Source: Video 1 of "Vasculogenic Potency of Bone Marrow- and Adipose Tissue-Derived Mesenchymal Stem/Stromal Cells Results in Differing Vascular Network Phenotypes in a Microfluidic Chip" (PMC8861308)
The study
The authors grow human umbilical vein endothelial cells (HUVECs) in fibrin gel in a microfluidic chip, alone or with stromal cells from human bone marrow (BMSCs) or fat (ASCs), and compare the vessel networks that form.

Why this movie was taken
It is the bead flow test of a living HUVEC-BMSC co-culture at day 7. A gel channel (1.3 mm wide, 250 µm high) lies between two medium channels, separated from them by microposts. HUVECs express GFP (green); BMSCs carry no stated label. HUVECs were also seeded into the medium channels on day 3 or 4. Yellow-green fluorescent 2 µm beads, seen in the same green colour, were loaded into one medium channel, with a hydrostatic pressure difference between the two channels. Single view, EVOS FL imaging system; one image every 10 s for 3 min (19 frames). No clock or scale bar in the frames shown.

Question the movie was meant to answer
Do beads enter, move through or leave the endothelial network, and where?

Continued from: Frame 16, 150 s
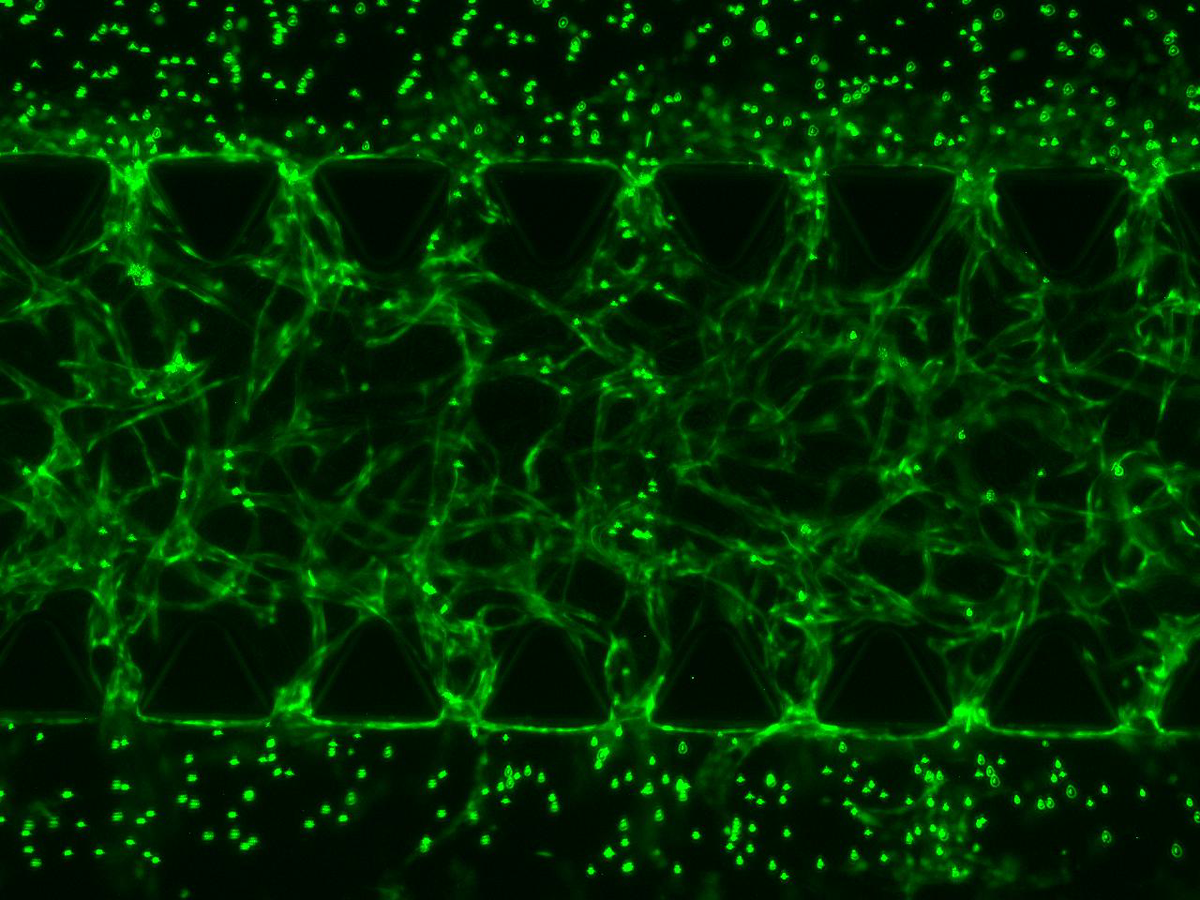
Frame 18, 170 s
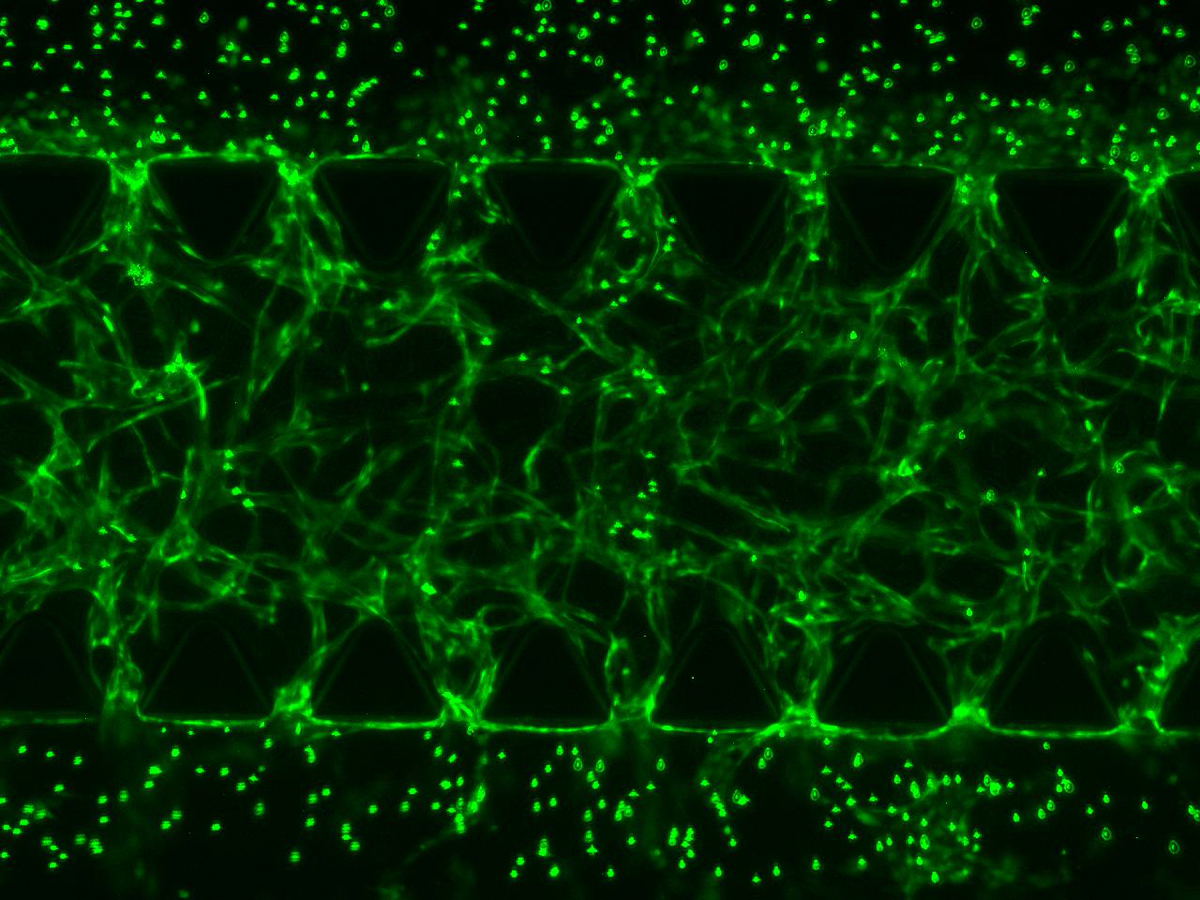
Pressure still drives beads quickly through individual HUVEC lumens, although the opposite channel barely moves. The ring-shaped bead that left a central mouth keeps creeping along the channel at nearly 3 µm/s while its outward motion fades, as expected where fluid leaving a vessel spreads into a wide channel. Other beads from that mouth move with it.

At the neighbouring exit, a thin streak lies along the feeding branch at 150 s and a longer one upstream at 160 s, when several beads appear at the lip and just outside. By 170 s these lie farther out, and bright slanted streaks fill the mouth itself with a blurred bead at its lip, so a burst of outflow is very likely. In this branch, one of two paused spots disappears while the bright clump stays.

Entry continues too: a long streak runs from the lip of one inlet down its throat at 160 s, and streaks lie in the lip and throat of the next at 170 s. Toward one end of the gel, bright streaks appear at 160 s, and by 170 s a long curved one leaves a bright junction. The bead followed there since 80 s reaches the edge of view at 160 s, after about 220 µm of travel partly back toward the loaded side. The central file stays lodged, and the endothelium is unchanged.

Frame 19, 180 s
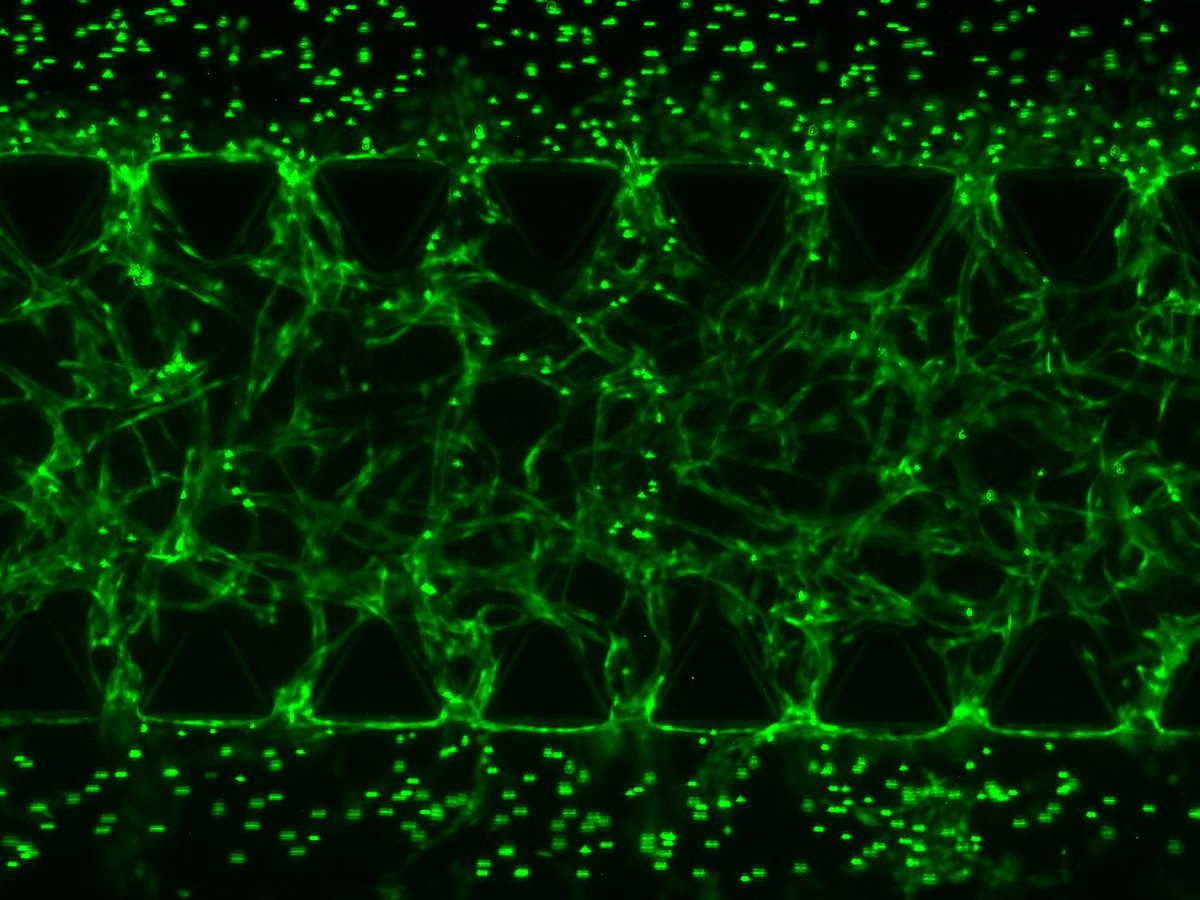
HUVEC lumens are still taking in and carrying beads at the end of the test. Streaks converge on the lips of two neighbouring central inlets, others lie in exit-side branches and in a branch toward one end of the gel, and a new spot sits above the central file. Suction into the network has therefore not run down in 3 min. The long curved streak at the bright junction has gone, so passage in any one branch remains intermittent.

Beads in both medium channels stretch from near-dots into short axial streaks, yet lodged beads and the endothelium stay sharp, so the stage did not move during the exposure. In the opposite channel, streaks lengthen away from the endothelial lining, as expected where flow slows near a wall. Beads there have drifted less far since 170 s than such a speed would carry them over 10 s, so the surge probably began late in the interval. Both channels change together, suggesting a shared disturbance such as a jolt, tilt or reservoir change.

At a central exit, the bright streaks in the mouth have cleared and a slanted one lies just outside, consistent with outflow. The central file stays lodged.

Overall, the frames support entry, lumenal transport and exit at several mouths, but no single bead is followed all the way across.

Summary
HUVECs in this day 7 co-culture form a branched endothelial network with open lumens, joined to the medium channels through mouths between the posts. Pressure moves fluid and beads through these lumens; BMSCs are unlabelled, so their part is not visible. At 0 s, long streaks mark fast flow along the loaded channel, bead streaks already follow branches, and some beads already lie in the opposite channel. By 50 s axial flow has slowed sharply in both channels, yet lumen streaks do not shorten with it: the longest in each image measures roughly 120–330 µm throughout. A pressure difference across the gel therefore probably persists while each channel levels out along its length. Streaks stand at or inside inlets in most images from 10 to 180 s, most strikingly as a fan at 110 s, and line up through the gel at 120 s. Beads lie in or fan from exit mouths repeatedly from 90 s on. Other beads stop: the central file, mostly in place by 40 s, remains at 180 s while streaks pass close by. Transport is continuous in the network as a whole but intermittent and uneven in each branch. Axial flow surges briefly in both channels at 180 s. The HUVEC branches show no visible remodelling over 3 min.

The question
The movie answers most of it. Beads move through HUVEC branches: streaks follow them in every image, and a few slow beads can be followed from frame to frame inside a lumen. Entry is well supported at several gaps on the loaded side, best at two central ones. Exit is well supported at several mouths: streaks lie inside a central mouth at 90 and 170 s, and at its neighbour one ring-shaped bead can be followed from the lip at 130 s into the channel by 170 s, when axial drift is weak. Separate bead images in the opposite channel rise from about 30 to 125, although early streaks overlap and some beads may come from outside the view. In the study's HUVEC-only movie, beads pile up at the gel border and the opposite channel stays essentially bead-free, so leakage through fibrin or past the posts is a poor explanation here, though that is a different chip. Ten-second gaps prevent following any bead all the way across.

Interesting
First, beads stay lodged while others pass nearby. One exit-side bead holds its place from 40 to 180 s, and at 70 s a streak runs straight across it. The vessel may have narrow or slow pockets, or HUVECs may bind or take up beads. I am confident of the retention, not its cause. Faster confocal imaging with a membrane label, and beads of different size or coating, would separate these.

Second, flow does not always head straight for the exit side. Near one end of the gel, a bead moves about 220 µm between 80 and 160 s at nearly 3 µm/s, sideways and partly back toward the loaded side, while streaks elsewhere cover comparable distances within one exposure. The network probably contains loops and slow cross-links. I am fairly sure of this track; bead velocimetry at several frames per second would map the pattern.

Third, several out-of-focus beads, absent at 0 s, settle by 40–50 s around an apparently empty space, and most remain at 180 s. Dim HUVEC branches run beside or beneath them, and at 30 s a blurred streak lies along one such branch, so they more likely mark vessels at another depth than escape into fibrin. Z-stacks and a dextran leak test would show.

Fourth, HUVEC strands and a patch of cells extend from exit-side gaps across the opposite channel's field and stay put. They may be seeded lining on the channel wall or outgrowth from the network. Their presence is clear, their origin unknown; labelling seeded and gel HUVECs differently and imaging daily would tell.

